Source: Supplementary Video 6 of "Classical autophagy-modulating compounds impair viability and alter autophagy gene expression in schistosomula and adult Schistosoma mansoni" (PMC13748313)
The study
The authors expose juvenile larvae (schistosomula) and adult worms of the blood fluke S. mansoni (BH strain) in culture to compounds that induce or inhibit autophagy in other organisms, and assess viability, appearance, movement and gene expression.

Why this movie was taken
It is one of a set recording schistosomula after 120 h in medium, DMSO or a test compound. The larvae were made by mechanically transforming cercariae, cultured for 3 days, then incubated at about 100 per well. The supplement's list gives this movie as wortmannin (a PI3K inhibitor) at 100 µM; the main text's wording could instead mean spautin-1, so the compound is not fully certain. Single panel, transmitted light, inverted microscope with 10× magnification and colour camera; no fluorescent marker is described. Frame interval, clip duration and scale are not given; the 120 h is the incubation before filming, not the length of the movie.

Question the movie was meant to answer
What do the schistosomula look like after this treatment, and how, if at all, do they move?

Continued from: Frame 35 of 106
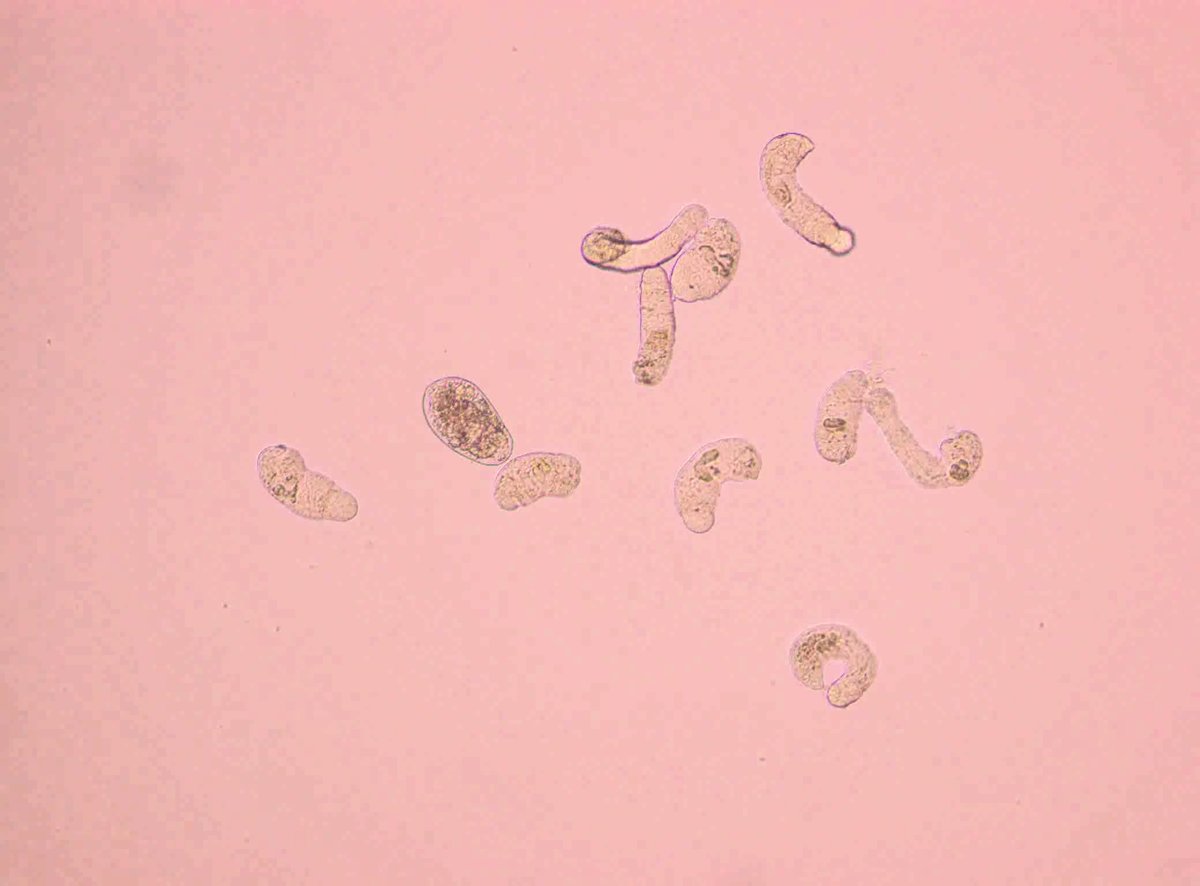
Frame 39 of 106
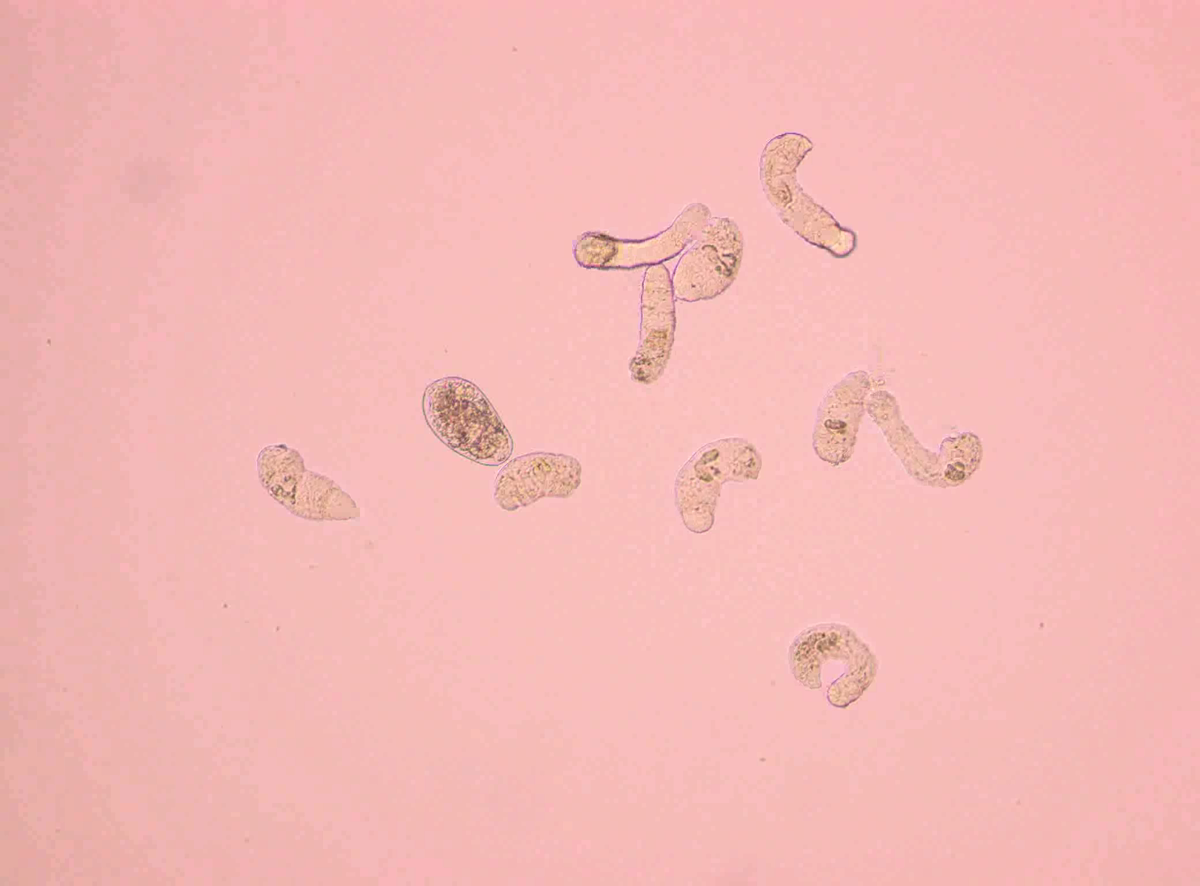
The constricted larva, until now counted as holding a fixed posture, proves able to move: its blunt end narrows into a short pointed tip, almost all of it in the last part of the interval, while the waist and gut-bearing half stay in place. Circular muscle in that end probably squeezes the soft tissue forward, a probing extension of a kind typical of live schistosomula. This corrects the earlier reading of the animal as static: its waist may be held, but the muscle beyond it still works.

The J-shaped larva continues to unfold. Its once-coiled end straightens and pushes further outward, and the dark loop seen where the fold overlapped the body shrinks to a compact mass at the end. Longitudinal muscle that held the fold is probably still relaxing. The straight larva below swings its lower end slightly, and the slender larva's hook and gut contents reshape a little.

The tapered and ring-shaped larvae mostly hold their postures. The dark granular animal remains inert, and none crawls.

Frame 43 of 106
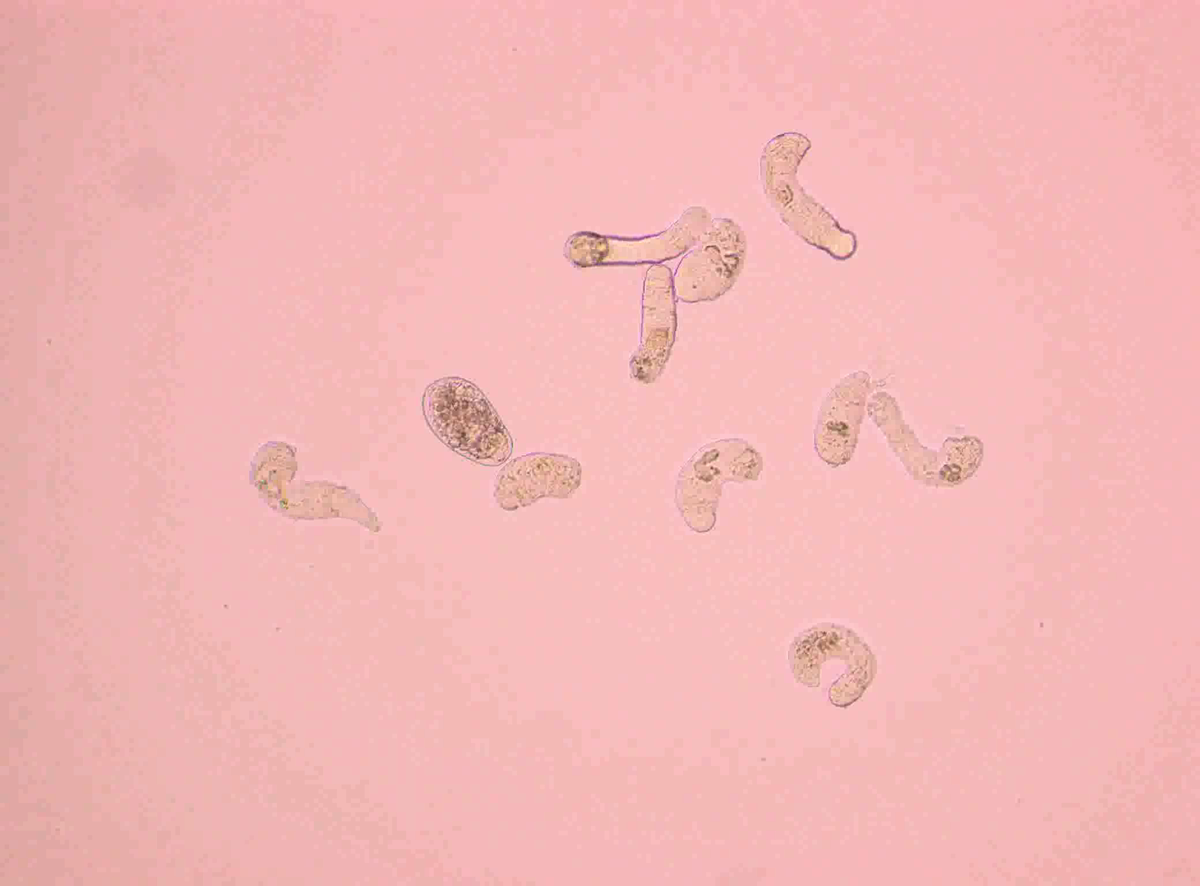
The constricted larva turns its local probe into a whole-body extension, the strongest movement so far, lengthening by about 40%. Its pointed end pushes out steadily into a thin, drooping tip while the body behind it slims and the gut-bearing end bends into a sharper hook. Circular muscle probably squeezes the soft body longer, and longitudinal muscle on one side bends it at the same time. Its compact gut contents spread out along the bend, as expected if the body wall presses on them. The waist deepens into an angle, so it is not the fixed feature suggested earlier.

The J-shaped larva continues to relax, its once-coiled end moving outward as the section behind it lengthens. The ring-shaped larva's ends part slightly again, a second small relaxation of its curl. The kidney-shaped larva beside the particles narrows toward one end and its gut spot moves, which makes a contraction of its own more likely. The others largely hold their postures and the dark granular larva stays inert. The constricted larva extends in both directions without clearly shifting its midbody, so this is stretching, not crawling.

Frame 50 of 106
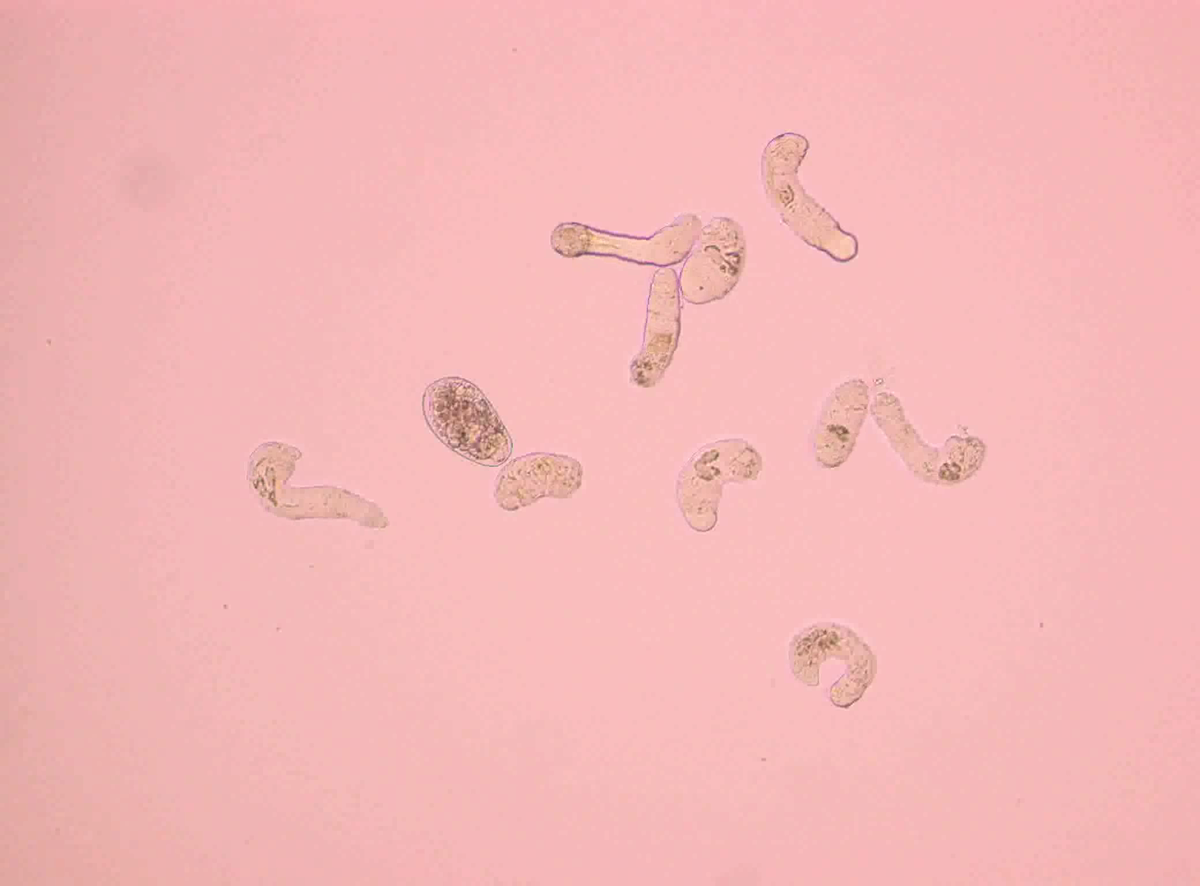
The J-shaped larva passes from simple relaxation into active elongation. Its once-coiled end pushes steadily outward while the section behind it thins into a neck, leaving a round knob at the tip, and the body nearer the oval larva thickens into an elbow. Circular muscle probably squeezes the neck and drives soft tissue both ways. The knob becomes paler and loses its dark rim, which fits the last of the fold straightening out and the end coming level with the focal plane at least as well as contents spreading inside it. The oval and straight neighbours shift slightly with it, as expected from contact.

The constricted larva straightens its drooping extension and pushes it a little further, ending in a blunter tip. Its gut contents gather into a streak along the bend, and its hooked end draws out a small point, so both halves still work.

The kidney-shaped larva retracts and rounds its narrow end away from the particles, and its gut spot broadens; reversing its earlier narrowing makes its own contraction convincing. The tapered, ring-shaped and barrel-shaped larvae largely hold, the dark granular one remains inert, and no animal crawls.

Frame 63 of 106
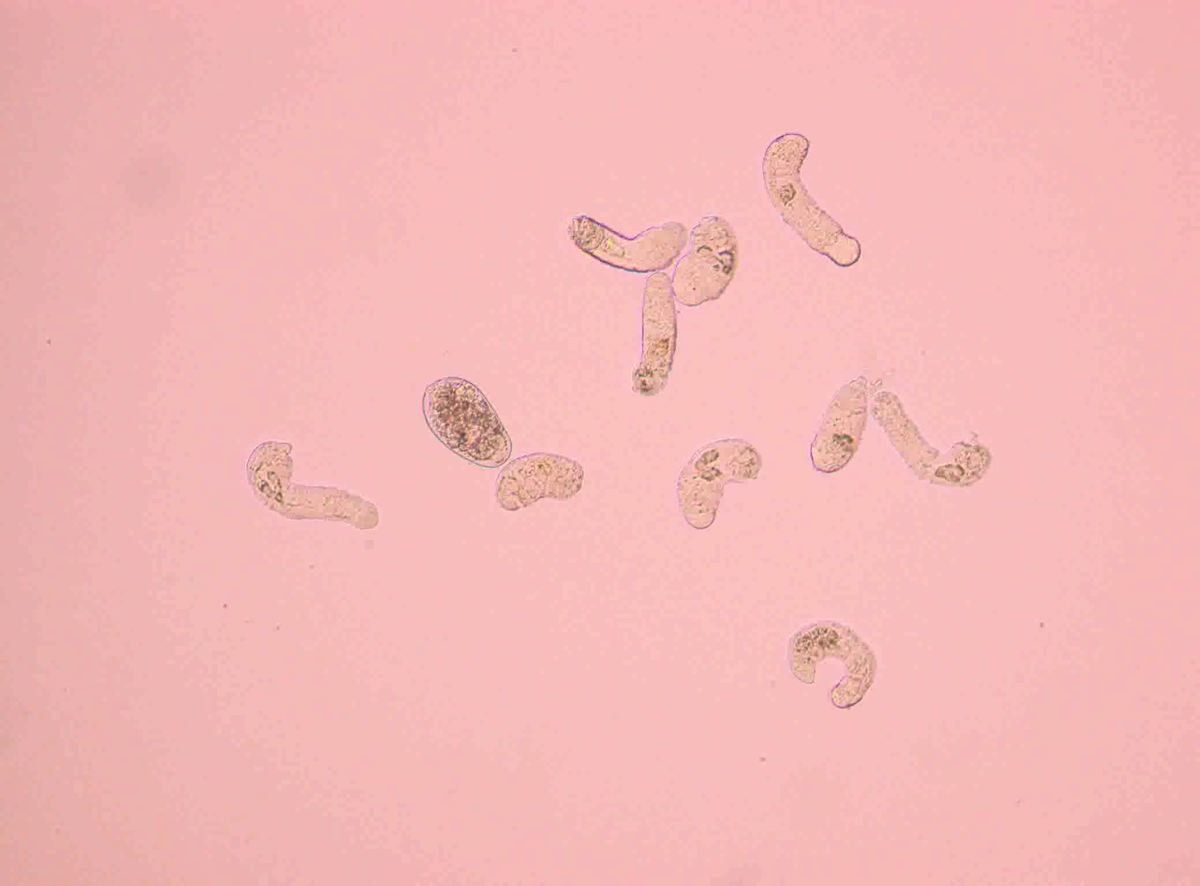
The J-shaped larva reverses its elongation: it keeps its thin neck at first, then late in the interval shortens and bends sharply. The neck thickens until the terminal knob merges into the body, and the knobbed end tips up into a shallow curve. Longitudinal muscle, stronger on the inner side, probably overcomes the earlier circular squeeze and pulls soft tissue back into the neck, so this animal can complete a full stretch-and-retract cycle. The oval neighbour shifts and becomes more indented, while the straight one swings more upright; contact probably explains part of this, but the oval larva's indentation could be its own.

The constricted larva withdraws its thin tip into a blunt, wider end as its hooked half stays in place, again probably through longitudinal shortening. The kidney-shaped larva narrows back toward the particles and fills out at its opposite end, repeating its earlier extension. The slender larva opens its hook slightly. The ring-shaped and barrel-shaped larvae largely hold, and the dark granular one remains inert. Stretching and retraction still produce no sustained crawling.

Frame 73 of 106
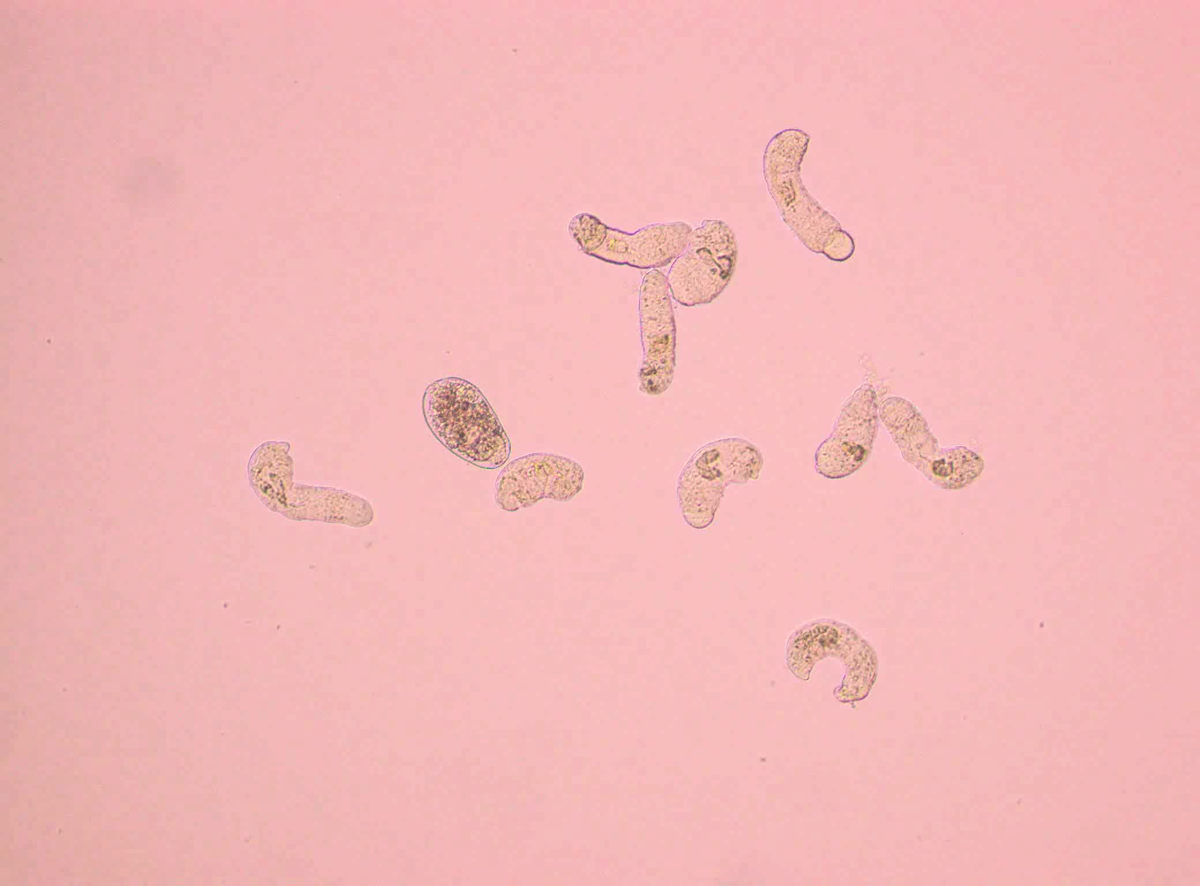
The slender larva beside the particles shortens through its whole length, making this the clearest action of the interval. Its gut contents first draw out into a streak along the bend. The hook then opens and the straight section thickens, and the contents gather into a compact dark mass. Longitudinal muscle on both sides has probably taken over from one-sided bending, pressing the gut together as the body shortens.

Its kidney-shaped neighbour narrows further at the end facing the particles and tilts, while its gut spot shifts. The particles beyond that tip lie in the same faint plume seen at the start and show no fresh release; they only look more numerous because the picture sharpens again here.

The tapered larva draws its body in behind its terminal knob, leaving a sharp collar around a clear, rounded bulb. Local circular contraction could do this, but a tegumental bleb is possible. The J-shaped larva's neck becomes slightly more distinct again. The ring-shaped larva's ends part further, and one of them pushes out a small nub, probably by local circular squeezing. The bent and barrel-shaped larvae largely hold, the dark granular one stays inert, and none crawls.

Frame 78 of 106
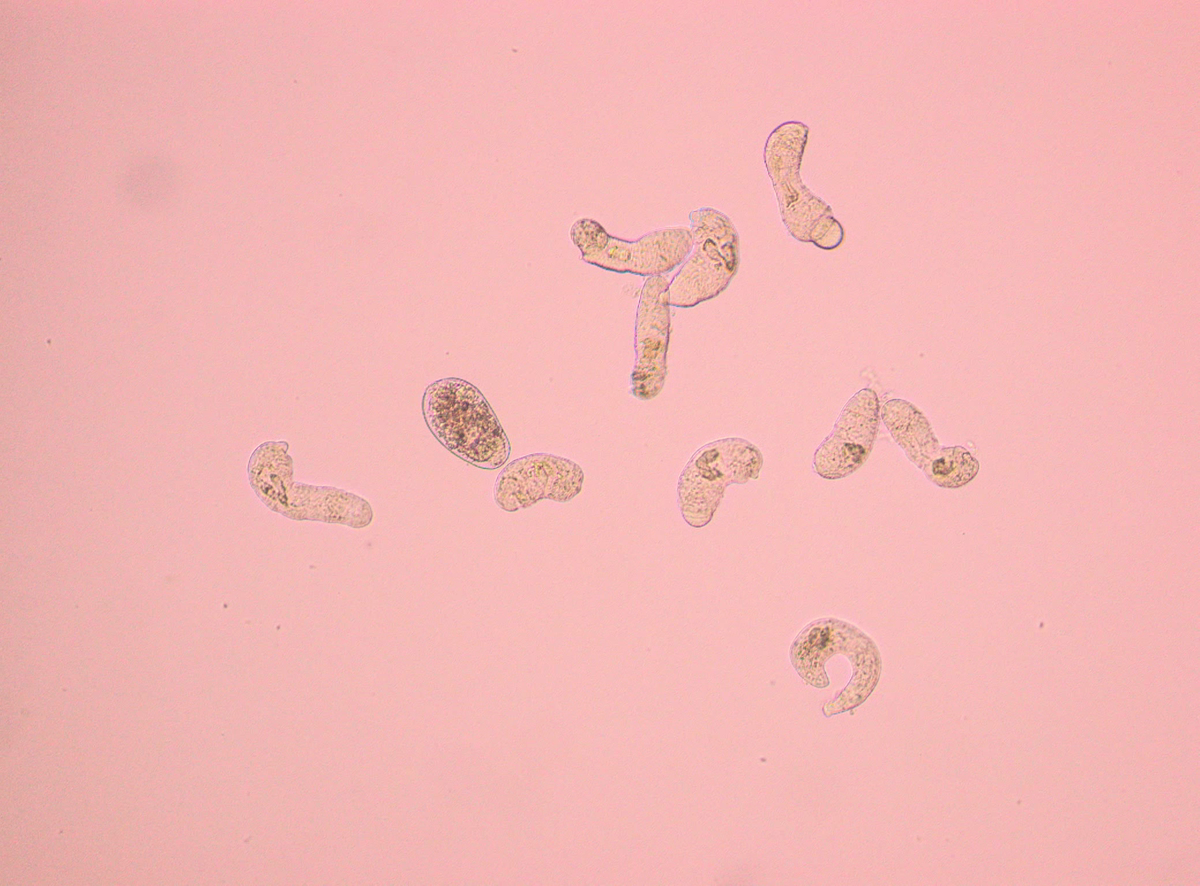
The oval larva in the cluster now contracts by itself, settling the earlier doubt about whether it was only being nudged. Its rounded body lengthens at both ends, mostly late in the interval: one end rises while the other narrows into a wedge between its two neighbours, and its gut outline stretches along the body. Circular muscle probably squeezes it longer, and this time it appears to be the one pushing, since the straight larva is displaced and tilts.

The ring-shaped larva draws one blunt end out into a thin tip that curves around, so circular squeezing probably combines with longitudinal shortening on the inner side. The tapered larva narrows at midbody and forms a short collar segment behind its clear bulb, pulling the bulb closer. That favours local muscle contraction around the bulb, although the bulb itself could still be a tegumental bleb.

The slender larva re-curls its hook slightly, gathering its gut contents. The constricted, bent and barrel-shaped larvae barely change, the dark granular one stays inert, and none crawls.

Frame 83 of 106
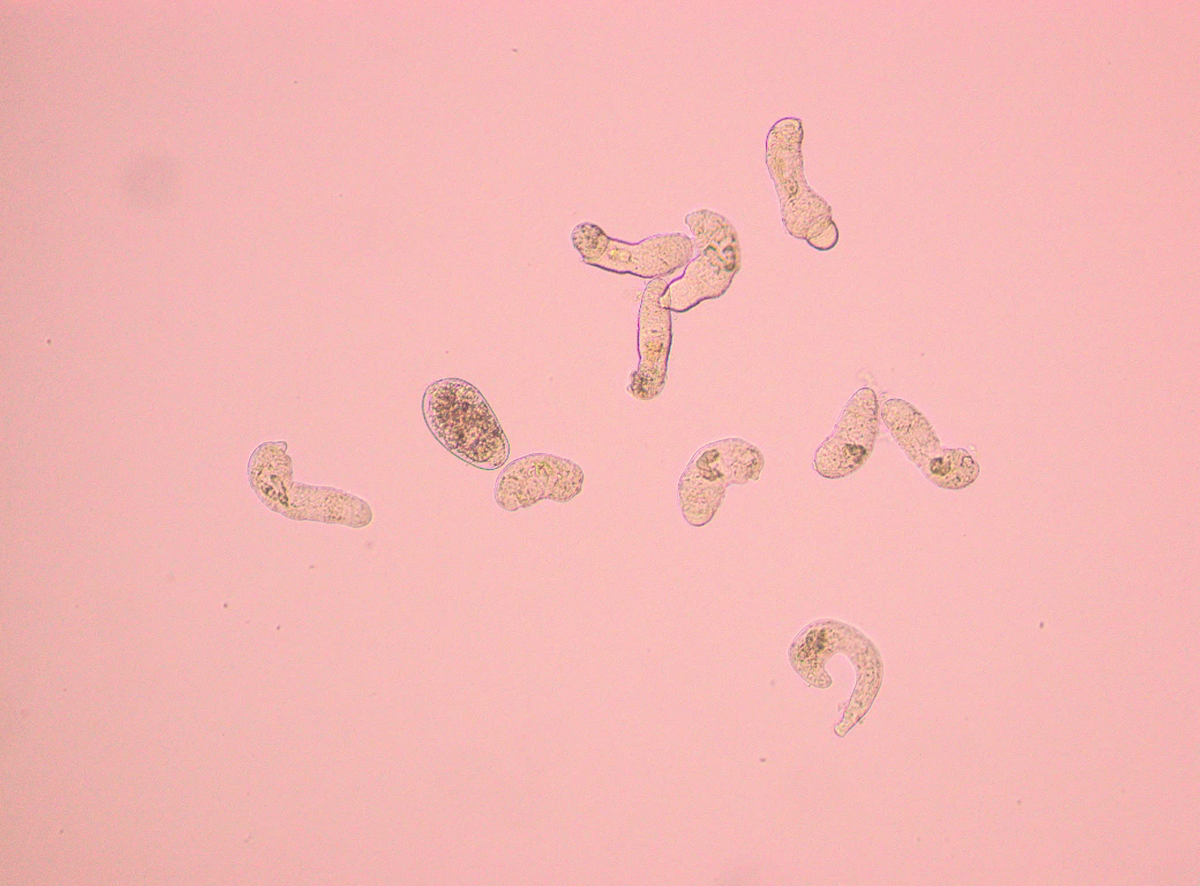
The ring-shaped larva turns its curled tip into a longer reach. The thin end pushes steadily away from the blunt end and the curl opens into a hook, while the gut-bearing part stays in place. Circular muscle probably squeezes this half longer as longitudinal muscle on the inner side relaxes.

The oval larva continues its own elongation. The wedge between its neighbours narrows and reaches over or under the end of the straight larva, a shallow waist forms behind the gut, and the gut outline compacts and moves, as expected if the body wall presses on it. The straight larva slims slightly too, perhaps by its own circular contraction.

The tapered larva thins at midbody and straightens, and its clear bulb sinks into the collar until only a dome protrudes. Such drawing-in favours a muscular end over a tegumental bleb, though tilt could contribute.

The remaining larvae largely hold, the dark granular one stays inert, and none crawls.

